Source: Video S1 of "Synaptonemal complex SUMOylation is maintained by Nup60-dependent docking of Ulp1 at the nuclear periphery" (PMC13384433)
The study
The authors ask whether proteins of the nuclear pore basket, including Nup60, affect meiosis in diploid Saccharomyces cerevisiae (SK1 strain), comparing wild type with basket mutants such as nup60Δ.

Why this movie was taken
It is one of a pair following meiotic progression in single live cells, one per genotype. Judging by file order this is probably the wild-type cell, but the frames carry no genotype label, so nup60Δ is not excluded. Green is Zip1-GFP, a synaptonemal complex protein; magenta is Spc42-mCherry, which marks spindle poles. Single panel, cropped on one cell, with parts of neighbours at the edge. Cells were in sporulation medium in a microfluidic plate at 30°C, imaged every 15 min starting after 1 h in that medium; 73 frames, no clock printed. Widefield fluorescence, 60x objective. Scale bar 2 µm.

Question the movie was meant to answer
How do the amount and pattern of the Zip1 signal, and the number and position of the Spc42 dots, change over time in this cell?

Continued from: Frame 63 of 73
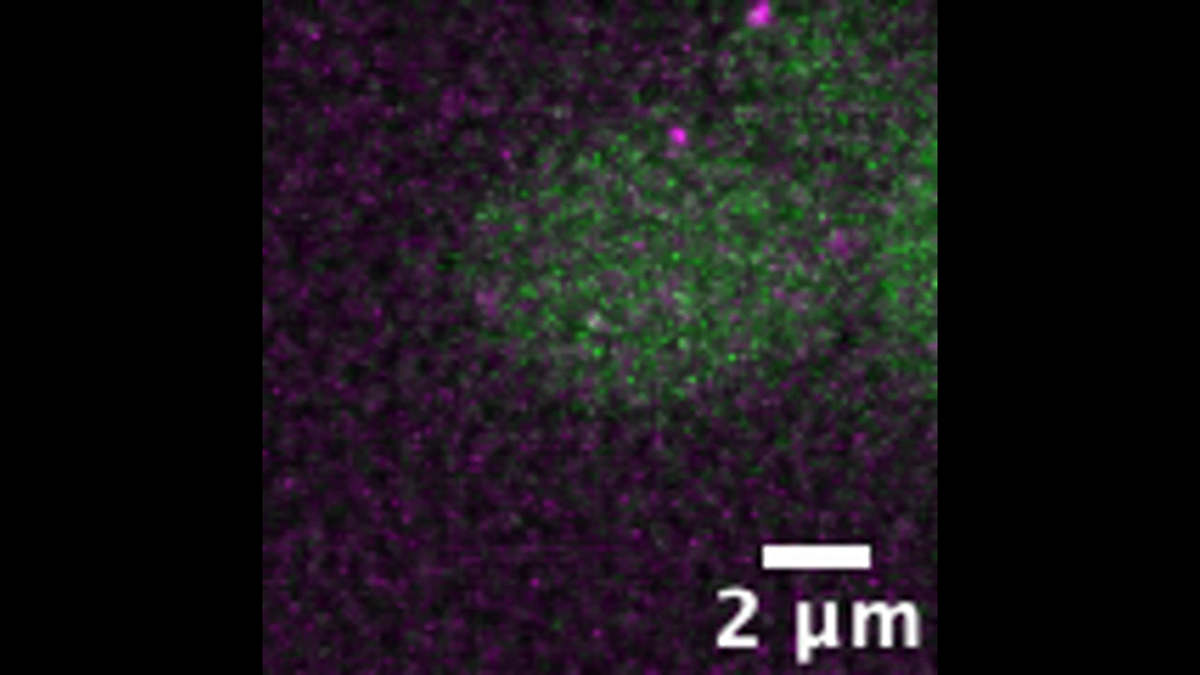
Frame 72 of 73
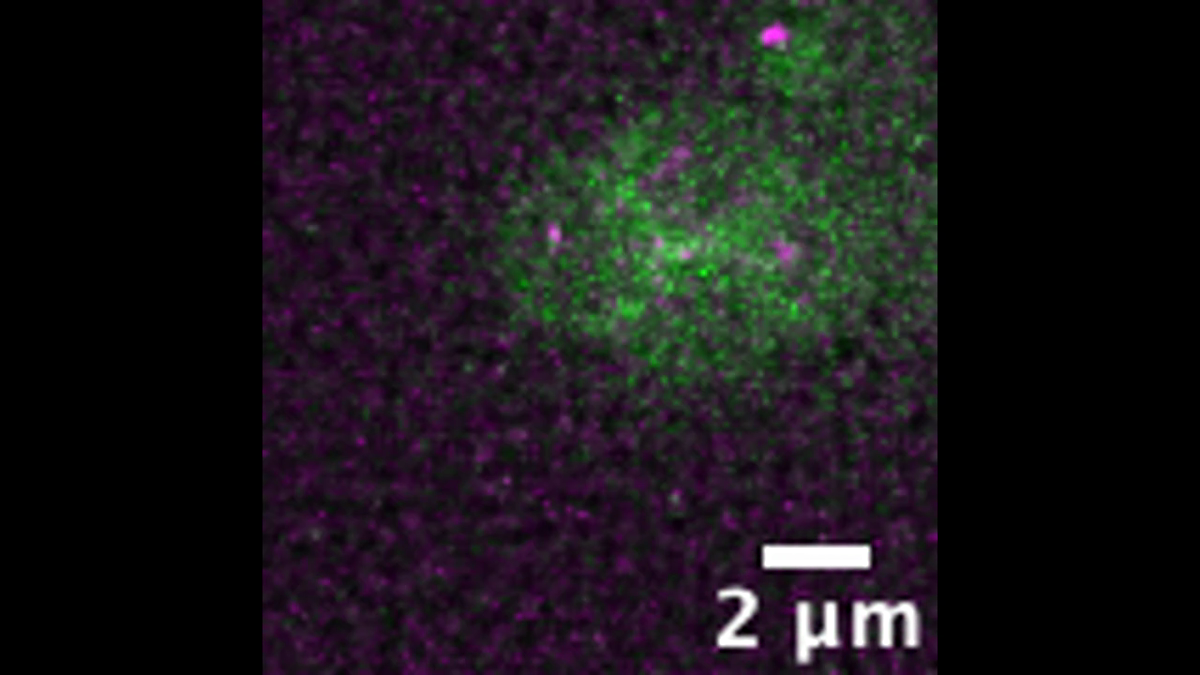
The cell now shows its best evidence of being a four-spore ascus. By 18 h in sporulation medium, brighter diffuse signal in the Zip1 channel formed an X-shaped ridge between four darker compartments. At 18½ h each compartment held one Spc42 focus, as expected for one haploid nucleus per spore. The ridge is probably leftover mother-cell cytoplasm between spores, or their touching walls, and likely autofluorescence or degraded reporter rather than a return of Zip1 to chromosomes. In other work, the mother cell's vacuole lyses as spores mature and the ascus shrinks around them. The end poles drew in from about 5.5 to 4.1–4.7 µm as the pattern appeared, which could fit, but tilt or sharper focus could do the same.

The doubtful fourth site now yields a Spc42-only focus, with the two-channel granule separate nearby, so it probably has a real pole. The pattern has since blurred.

The third cell keeps one bright, now elongated pole; faint haze beside it is not convincing nuclear Zip1.

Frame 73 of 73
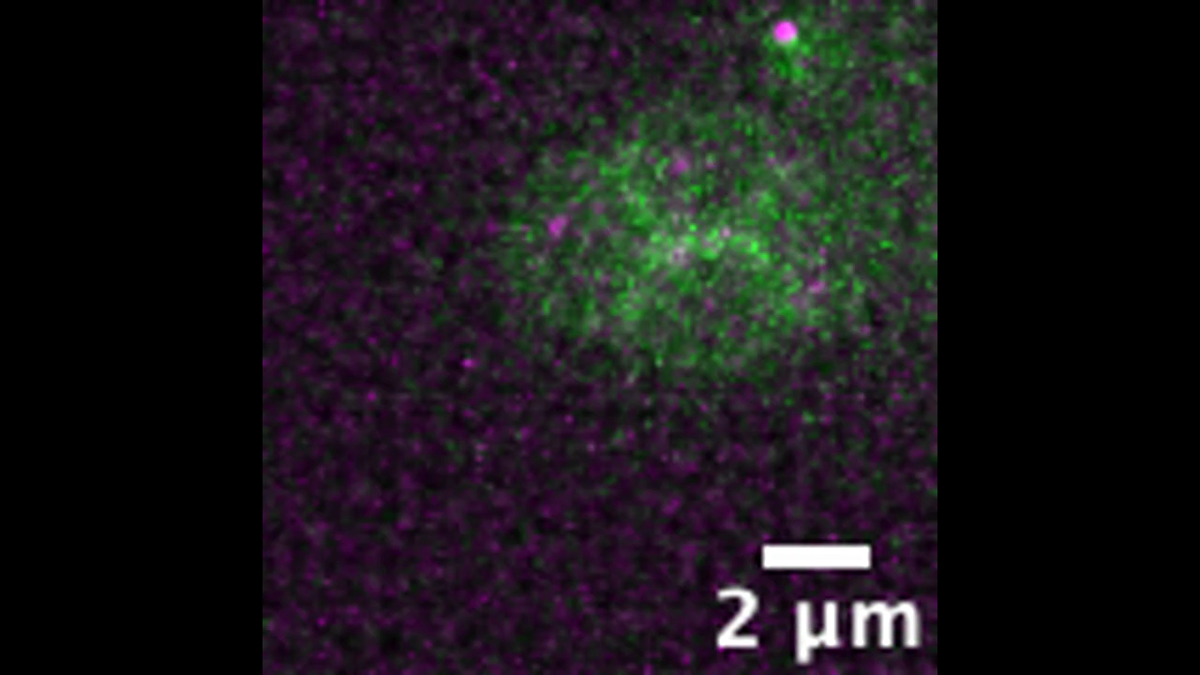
The cell ends the movie, at 19 h in sporulation medium, still looking like a four-spore ascus, with no sign of germination or re-entry into division. The diffuse ridge in the Zip1 channel has partly re-formed between darker compartments, three of which hold a dim Spc42 focus. The fourth pole is lost in noise, probably out of focus. The central two-channel granule persists. One end focus shifted about 0.9 µm while the other barely moved, widening their spacing from about 4.3 to 4.9 µm. This reversal weakens ascus shrinkage as the reason they drew in earlier and favours tilt or small spore movements.

The third cell's pole is round and single again, so its elongation was not separation; the weak haze beside it remains inconclusive.

Overall, this cell held nuclear Zip1 for about 4 h, lost it as its poles separated, and completed two divisions within about 2 h. That sequence is orderly, but one unlabelled cell cannot show what Nup60 contributes.

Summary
Meiosis pairs and recombines homologous chromosomes, then divides the nucleus twice. Zip1, a synaptonemal complex protein, reports the first phase, and Spc42 tracks the poles that organize each division. This cell began with one pole and no nuclear Zip1. Zip1 appeared beside the pole at about 2–2¼ h in sporulation medium, probably at clustered centromeres, and filled most of the nucleus by 3–3¼ h. The saturated Zip1 domain kept enlarging until about 5½–6 h and stayed high until 6¼ h, while one pole moved around a turning, changing nucleus. By 6½ h Zip1 had collapsed and two poles stood about 1.8 µm apart, as expected if Ndt80 and Cdc5 trigger prophase exit. The poles were about 6 µm apart by 7 h (probable anaphase I), four by 7½ h, and in widely separated pairs at 8 h (probable anaphase II). The strong foci were gone by 8½ h. Dim poles later recurred at four sites, and by 18–18½ h each occupied its own compartment, probably a four-spore ascus.

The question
The movie answers this clearly for Zip1 timing and the first pole separation, and partly for the rest. Zip1 went from absent (frame 1) to a patch by the pole (frame 6), then a saturated, enlarging nuclear domain (frames 9–22), and fell to faint haze within one interval (frame 23), never returning. Clipping hides threads and exaggerates size, so neither full synapsis nor the true amount can be judged; continued Zip1 addition would fit other work in which full-length complex keeps growing (PMC3469433). Spc42 went from one focus to two (frame 23), widely spaced by frame 25, then four (frames 27–30), then few weak dots (frame 36) and a dim four-site pattern (frames 54–73). Pole pairing in meiosis II is ambiguous here, but a companion movie with labelled nuclear masses shows two side-by-side divisions leaving a close pair at each cell end, which favours anaphase II. The companion movie with these same two markers, presumably the other genotype, passes through the same stages but loses Zip1 by 7¾ h, about 1¼ h later. That fits this cell being wild type: a nup60 allele that phenocopies loss of Nup2 delays the first division by about 1 h (PMC9071577). With one unlabelled cell each, this cannot show what Nup60 does.

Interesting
The prophase nucleus turns, reverses and deforms: its pole swung by up to about 140° between frames, and the companion cell's pole also changes sides. This could reflect cytoskeletal forces reaching chromosomes through the nuclear envelope. In other work, however, the pole moves little over about 6 minutes while chromosome ends move fast, and whole-nucleus motion may be slower (PMC8656277). Turning is likely, the cause uncertain. Three-dimensional imaging at seconds-to-minutes intervals over an hour, with latrunculin or without the telomere linker Ndj1, would test it.

Spc42 foci fell to roughly a third of their brightness 2 h after Zip1 loss in this cell, and faded more gradually about 1¾–2½ h after in the edge neighbour and 2¼–3 h after in the companion cell. A small non-meiotic neighbour kept a bright pole, so bleaching is not the cause. Poles may lose Spc42 or be remodelled as spores form. I am moderately confident that meiotic stage matters, but depth and crop could contribute. Calibrated z-stacks with a second pole protein and a prospore membrane marker would separate these.

The poles drew back after each probable anaphase, from 6 to 4.7 µm and from 6.8 to 4.7 µm. The companion cell's poles also retreated, from about 6.4 to 1.8 µm after probable anaphase I and from about 5.9 to 4.4 µm after probable anaphase II. Tilt in a single cell is therefore a less likely explanation, and spindle breakdown may let the nuclei relax. Confidence is moderate; labelled tubulin and three-dimensional pole distances would test it.

